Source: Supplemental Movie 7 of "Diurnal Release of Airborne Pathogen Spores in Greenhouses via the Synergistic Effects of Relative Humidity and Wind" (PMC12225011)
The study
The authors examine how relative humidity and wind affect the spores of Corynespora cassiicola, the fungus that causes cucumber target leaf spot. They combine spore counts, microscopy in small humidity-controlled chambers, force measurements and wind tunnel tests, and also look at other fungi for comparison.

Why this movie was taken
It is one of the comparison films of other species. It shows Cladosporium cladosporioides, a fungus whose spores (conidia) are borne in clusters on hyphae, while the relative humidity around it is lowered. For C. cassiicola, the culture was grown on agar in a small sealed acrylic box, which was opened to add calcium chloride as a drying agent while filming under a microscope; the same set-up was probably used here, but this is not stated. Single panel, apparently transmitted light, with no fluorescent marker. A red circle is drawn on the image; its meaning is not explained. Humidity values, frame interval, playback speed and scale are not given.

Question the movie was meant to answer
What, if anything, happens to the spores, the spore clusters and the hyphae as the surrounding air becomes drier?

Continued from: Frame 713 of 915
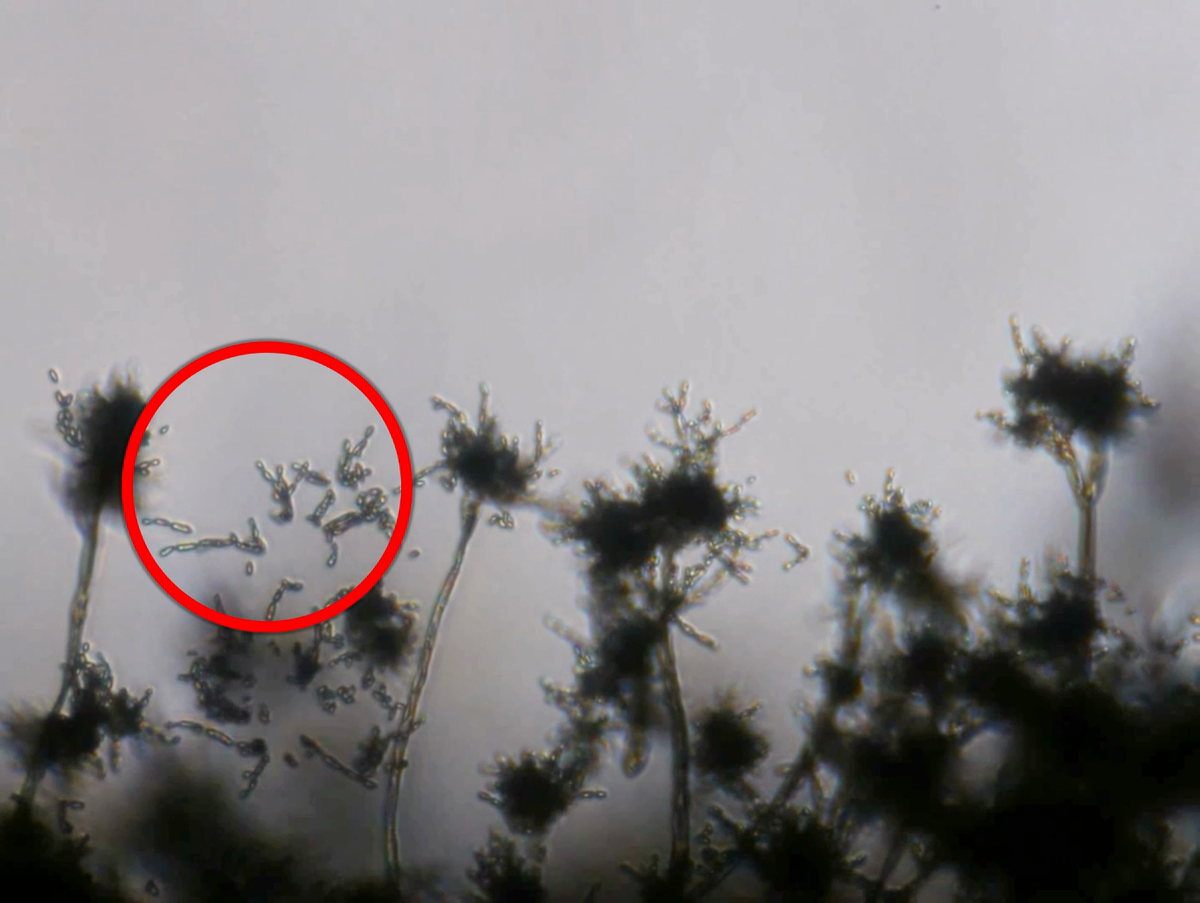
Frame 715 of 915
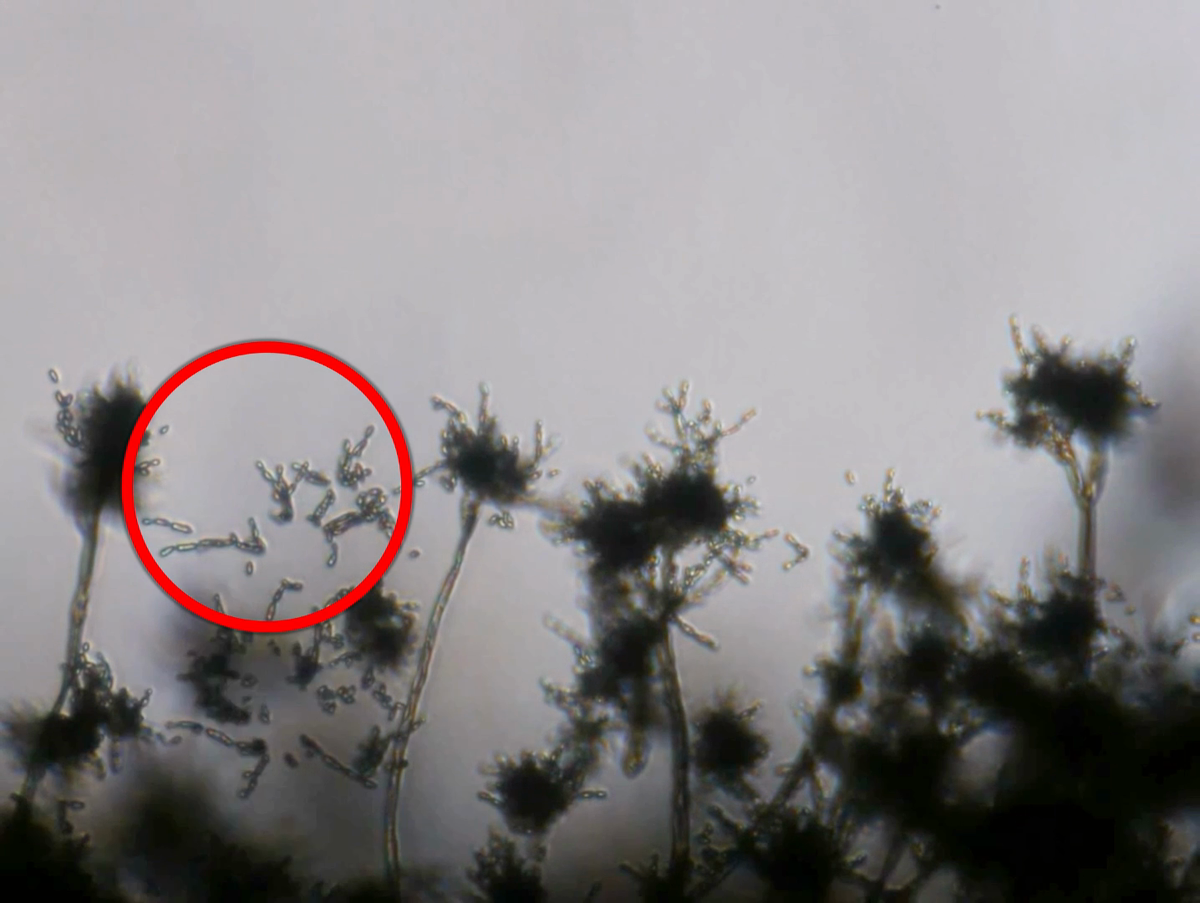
The blurred core snaps sideways again, a further large slip as drying goes on loading it. Within two frames it jumps farther toward the leftmost stalk, and the large blurred mass low beneath it also seems to shift slightly the same way. A stalk or support tilting as it dries probably loads slowly while conidia, neighbouring hyphae or the chamber wall hold the core, then slips when a contact fails. Hygroscopic twisting is still possible, but no rotation can be followed.

The core's departure clears its shadow from the short chain at the circle's lower edge and from conidia on the inner side of the cluster below. These keep their places, which again fits spores stuck to an unseen wall; whether any were torn off now or were merely uncovered cannot be told. The denser head, sharp stalks and fork do not move, which rules out a nudge, and no conidium visibly becomes airborne.

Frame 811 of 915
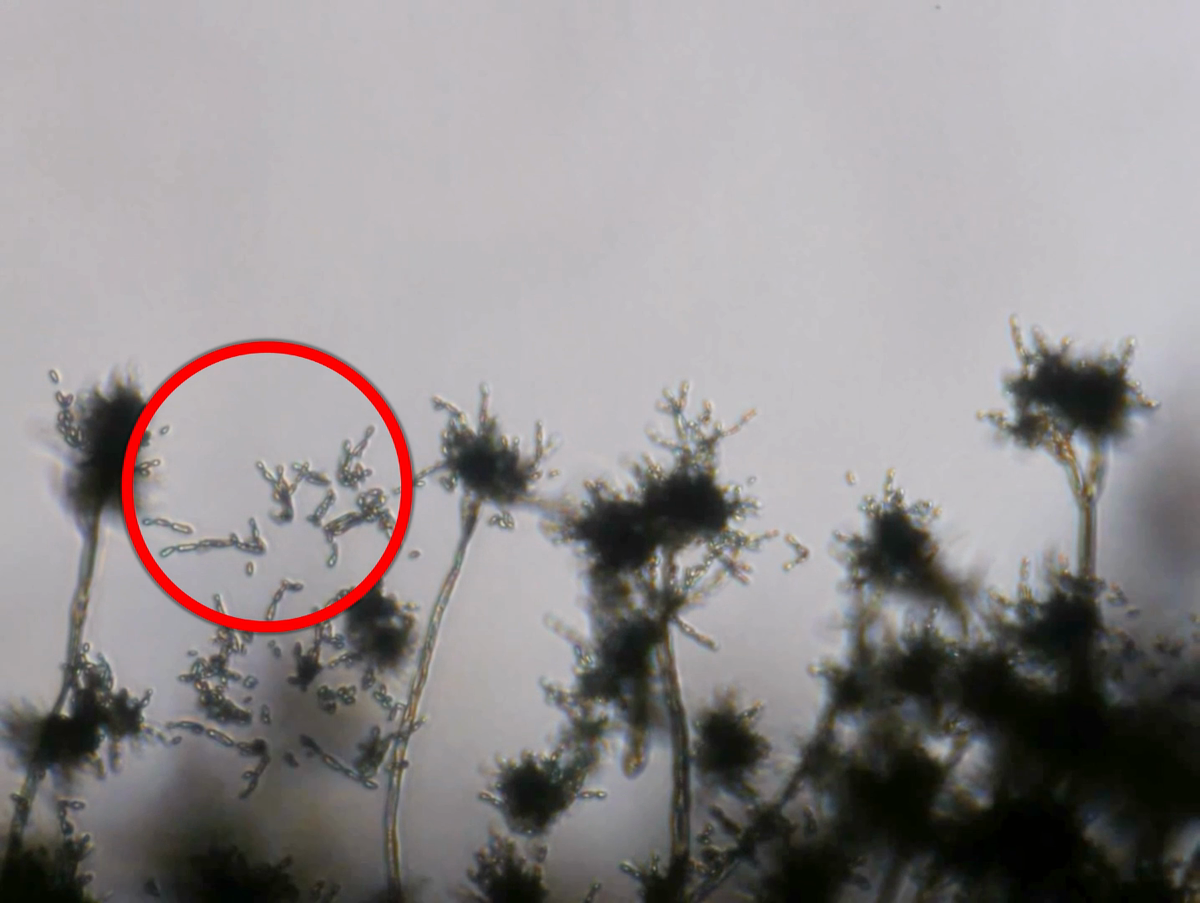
The blurred core now swings back away from the leftmost stalk, then sinks and blurs further, so its drying support is no longer pulling one way. It returns in several small steps, clearest near frames 737, 745 and 769-771, and slips briefly toward the leftmost stalk again near 809. Failure of successive contacts could let a bent stalk rebound, and hygroscopic twisting could also reverse its direction, but the stalk stays hidden and no rotation can be followed.

The core's retreat clears the cluster beneath the circle, which resolves into a loose spread of short chains and single conidia with no visible stalk. Much of its earlier darkness was therefore the core's shadow. These spores keep their places, further favouring adhesion to an unseen wall.

The mat keeps sinking, probably through water loss, baring more of the leftmost stalk's base, widening gaps beyond the central stalk and exposing scattered conidia near the forked stalk. Under the small head it also starts to jerk, slightly near frame 791 and more widely near 803, so stick-slip release now reaches well beyond the circle. The sharp stalks and fork do not bend further, and no conidium visibly becomes airborne.

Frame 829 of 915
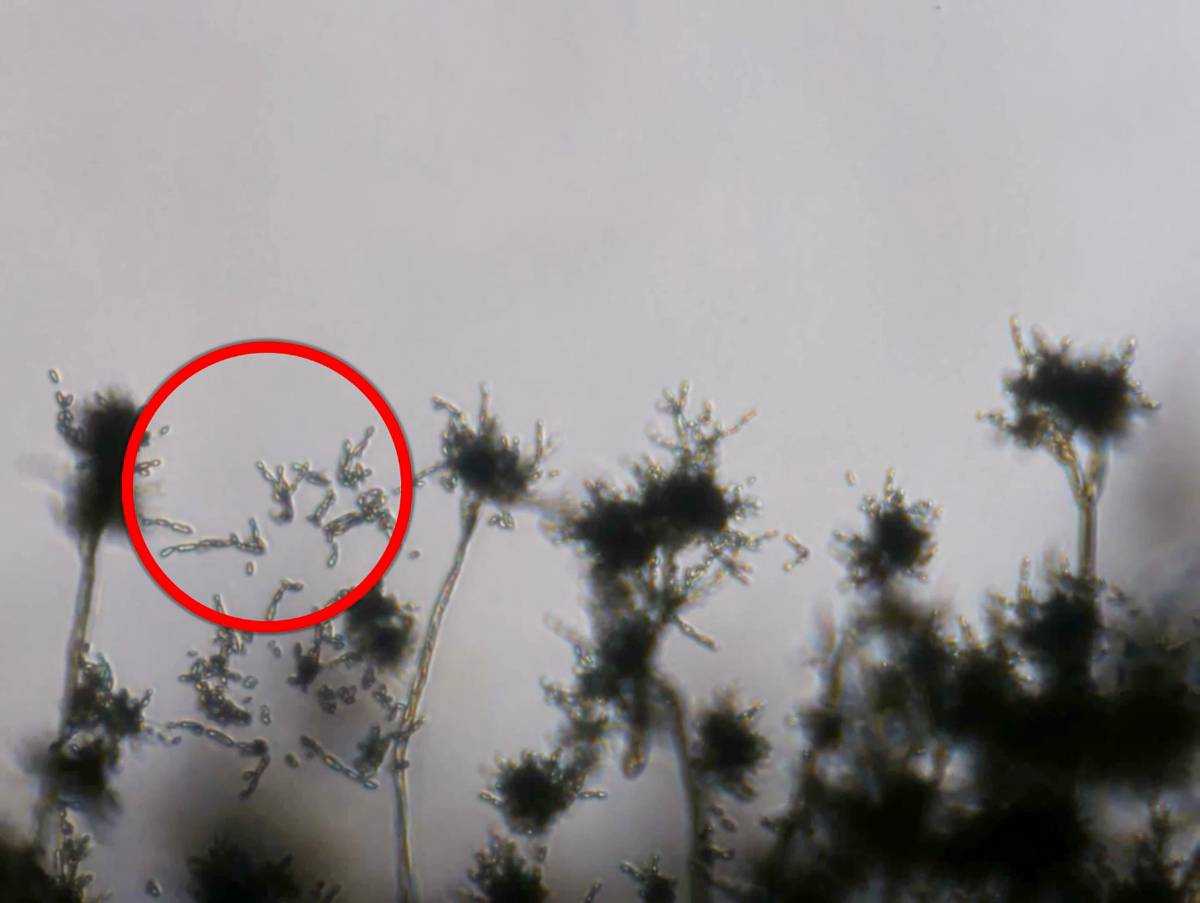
The drying support now bends and drags sharply focused conidiophores. At about frame 819 the lower part of the central stalk jumps sideways, toward the forked stalk, while its spore-bearing top stays put. The straight upper stalk is replaced by a sharp bend below it, and one view cannot tell whether the stalk is buckled or partly torn there.

Late in the interval (by 829) the leftmost conidiophore is tugged hard. The dark clump at its foot drops and swings the same way, and the dark core of its head is pulled down with it, while conidia at that head's edge and the sharp side cluster lower down stay exactly where they were. The core and stalk are therefore still joined and under tension, whereas the stationary conidia are probably held by the chamber wall. A nudge would have moved them too. Mycelium or agar contracting unevenly is the likeliest source of the pull; twisting by the stalks themselves is possible, but no rotation can be followed.

The mat between the small head and the forked stalk slips in at least two large steps, first carrying a blurred mass down from that head. The lower second tall stalk shifts slightly too. The stranded conidia stay fixed, and none visibly becomes airborne.

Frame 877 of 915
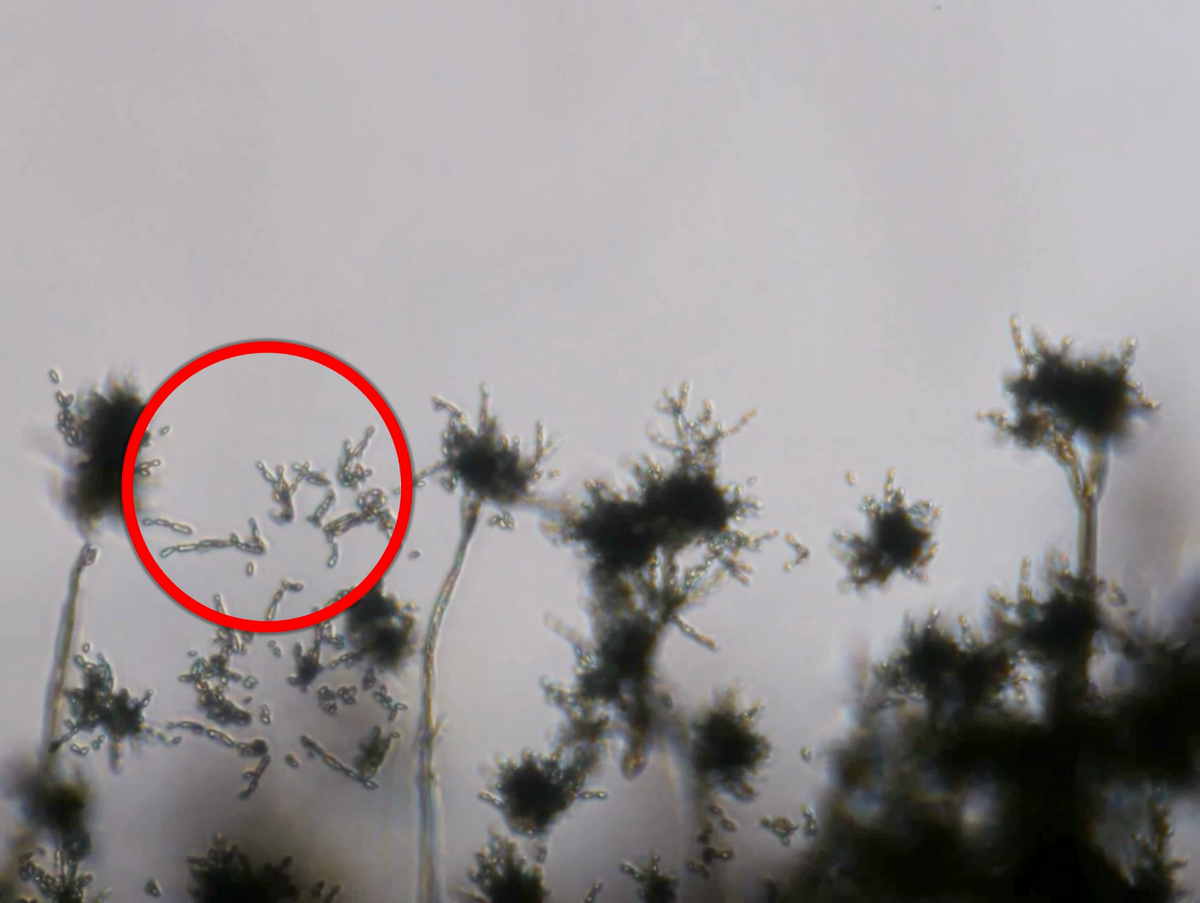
The leftmost conidiophore now pulls out of its own spore head. At about frame 837 the head's core, which the taut stalk had dragged down, springs back up most of the way to its old position, and the stalk's rounded tip appears at the head's lower edge as its foot swings outward, away from the circle. Recoil at the moment of parting shows that stalk and head had been joined under load, so the connection probably failed here. The tip then draws down in small steps until a narrow gap separates it from the head. The sharp side cluster lower down stays put throughout, as expected if it is stuck to the chamber wall.

In the same slip, and again near frame 873, the lower second tall stalk swings toward the central one without moving its head. The central lower stalk gradually blurs away, probably drawn out of focus. Near the forked stalk, the mat first subsides slowly, then retreats abruptly at 871-873, leaving the small head well clear and exposing scattered conidia.

Stalks moving in different directions fit uneven contraction better than a nudge. Twisting remains unproven, and no conidium visibly becomes airborne.

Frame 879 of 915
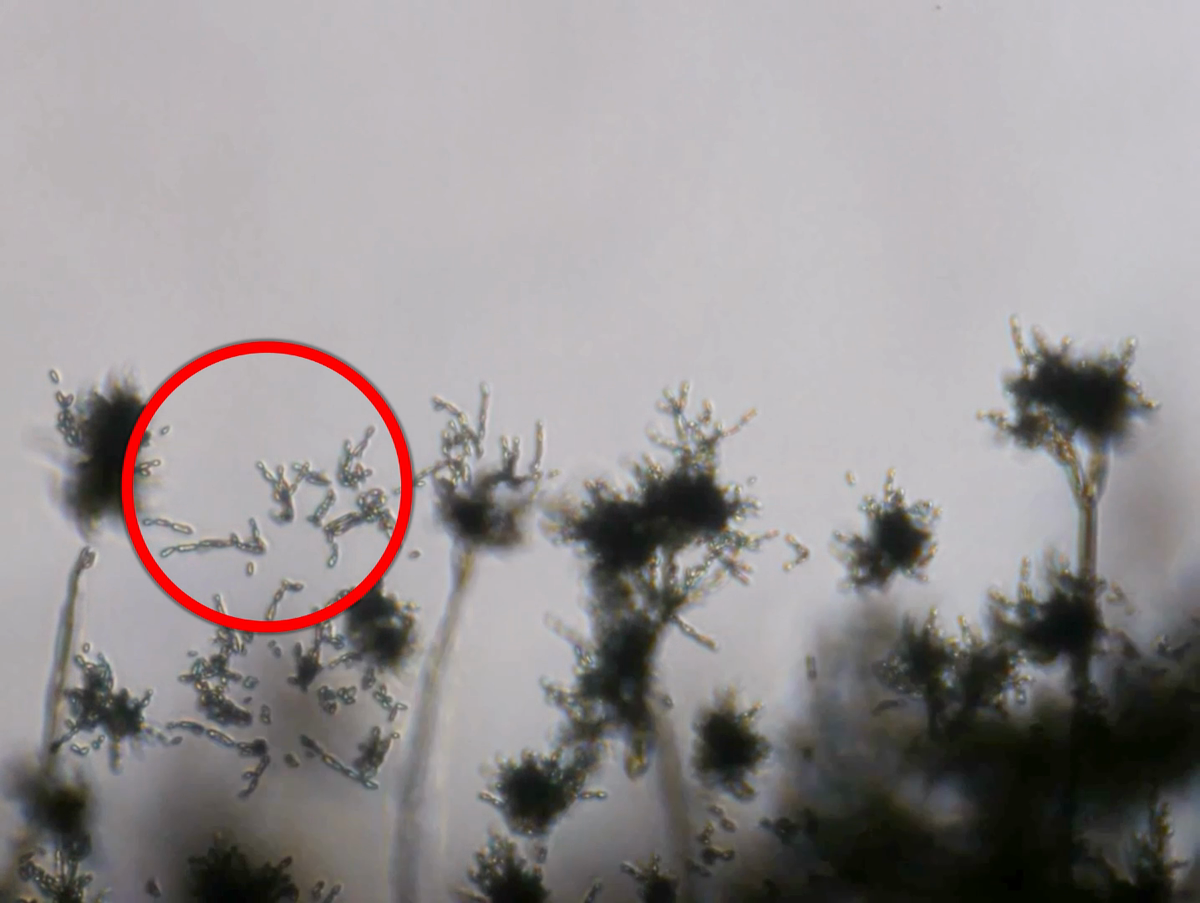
The second tall conidiophore now tears away from part of its own spore head, the clearest sign yet that pull on the stalk can strip chains from it. Within two frames its dark core drops and blurs and its stalk swings back toward the circle and loses focus, while the upper chains stay sharp and in place. Neighbouring heads keep their focus, so the stalk has probably been drawn out of the focal plane by drying mycelium or agar, leaving chains stuck to an unseen chamber wall. Some spore junctions probably failed, though a dark strand still seems to bridge part of the gap.

This head's earlier stillness therefore probably reflected adhesion, with strain building until the hold failed.

The mat beside the forked stalk also blurs and shifts toward the small head, leaving small clusters and a lone cell sharp, and the central lower stalk reappears, blurred. The slip is thus colony-wide. Twisting remains unproven, and the detached spores stay put, with none visibly becoming airborne.

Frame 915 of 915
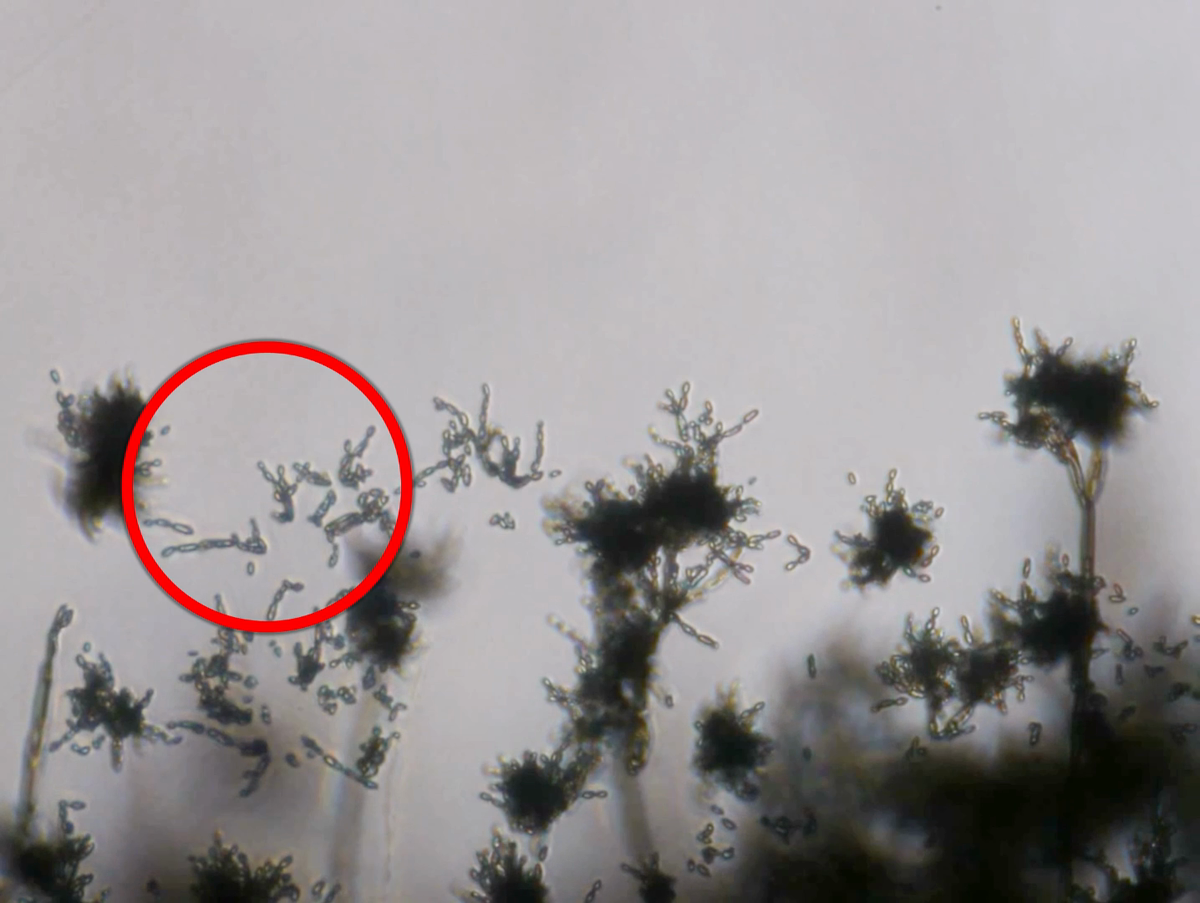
The second tall conidiophore now fully withdraws from its stranded chains, so the dark bridge seen last time has given way, by about frame 881. Freed, its blurred core first swings slightly away from the circle, then slides down and toward it, quickly at first and then slowly. The upper chains keep their shape. The small conidial group that has long sat just below this head is briefly covered by the core and reappears unmoved. Some spore junctions must have failed if the upper chains belonged to this head, as their earlier continuity suggests. A faint line persists where the stalk had been, perhaps a contact trace on the chamber wall.

Continued contraction of drying mycelium or agar probably pulls the feet, and near frame 891 one slip jerks several stalks at once. The leftmost stalk draws well below its stationary head, the central lower stalk shifts toward the second tall one, and the mat exposes more conidia near the forked stalk, whose fork keeps its shape.

Drying thus separates spores from hyphae here by pulling on them, but apparent wall adhesion supplies the opposing hold. Free aerial heads might not shed the same way; neither a rotating hypha nor airborne release is visible.

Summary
Cladosporium cladosporioides holds branching chains of dry conidia above its mycelium on upright conidiophores. The colony starts wet, with probable water drops on several heads. These go between about frames 27 and 37, and the chains survive the retreating water surface without visible loss.

Soon after the light changes at frame 69, one cell of the leftmost stalk folds into a tapered, kinked form (about 85–105), and the second tall stalk thins slightly below its head. Meanwhile the mycelium or agar behind the sharp plane starts to sink, probably because it is losing water. At frame 239 a sudden jerk probably breaks a chain above the low head, leaving its end conidium in place. The circled mass then slides away from chains that seemed to crown it, in a mixture of creep and slips (437, 539, 613, 641, 645, 715 and others).

Late contraction drags whole conidiophores. The central stalk bends or partly tears (819). The leftmost stalk pulls its head's core down (829), then parts from it as the core springs back (837). The second tall conidiophore withdraws from its upper chains (879–881). The spores left behind keep their places and their focus, so an unseen chamber wall probably holds them. The fork keeps its shape.

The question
The movie answers the question largely. As the air dries, surface water disappears, then some stalk cells deform, and then conidiophores shift and bend as their support contracts. Conidia and whole clusters become separated from hyphae, probably a single conidium at 239, and most convincingly at the leftmost head (837) and second tall head (879–881). Individual conidia show no clear change in shape.

No conidium visibly becomes airborne. The study lists this film as spore release with falling humidity, which fits if release means separation. Here separation seems to need the opposing hold of a wall, so the movie does not show that drying alone releases spores from free heads. The kinked stalk cell could be a fold or a partial twist, because no rotation can be followed. Without humidity values or a frame interval, no threshold or rate can be given.

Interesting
First, the colony moves by stick-slip, in many jerks from 239 to 891. Drying may store elastic strain that adhesion releases suddenly, which could shake spores loose; the recoil of the leftmost head at 837 shows that a joined stalk and head were under tension. I am sure of the jumps, less so of where strain is stored. High-speed filming of wall-free colonies, with beads tracked in the agar, would test it.

Second, the circled core reverses direction between 715 and 811, and stalk cells change form at about 85–105. Elastic rebound, cell collapse, hygroscopic twisting or a shifting support could contribute. In the same study's Botrytis film, stalks flatten after their drops disappear, so collapse is plausible here too. Confidence in twisting is low. Marked single conidiophores, filmed from two angles through humidity cycles, with killed hyphae as a control, would separate these.

Third, many conidia stay behind as chains or clumps, although one single conidium seems to break off at 239. Junctions within chains may often outlast those joining them to the stalk, so dispersal units could be multicellular, although a wall may simply hold the chains together. Confidence is moderate for the clumps and low for the junction ranking. Micromanipulator pulls at set humidities, and air sampling of clump sizes, would test this.

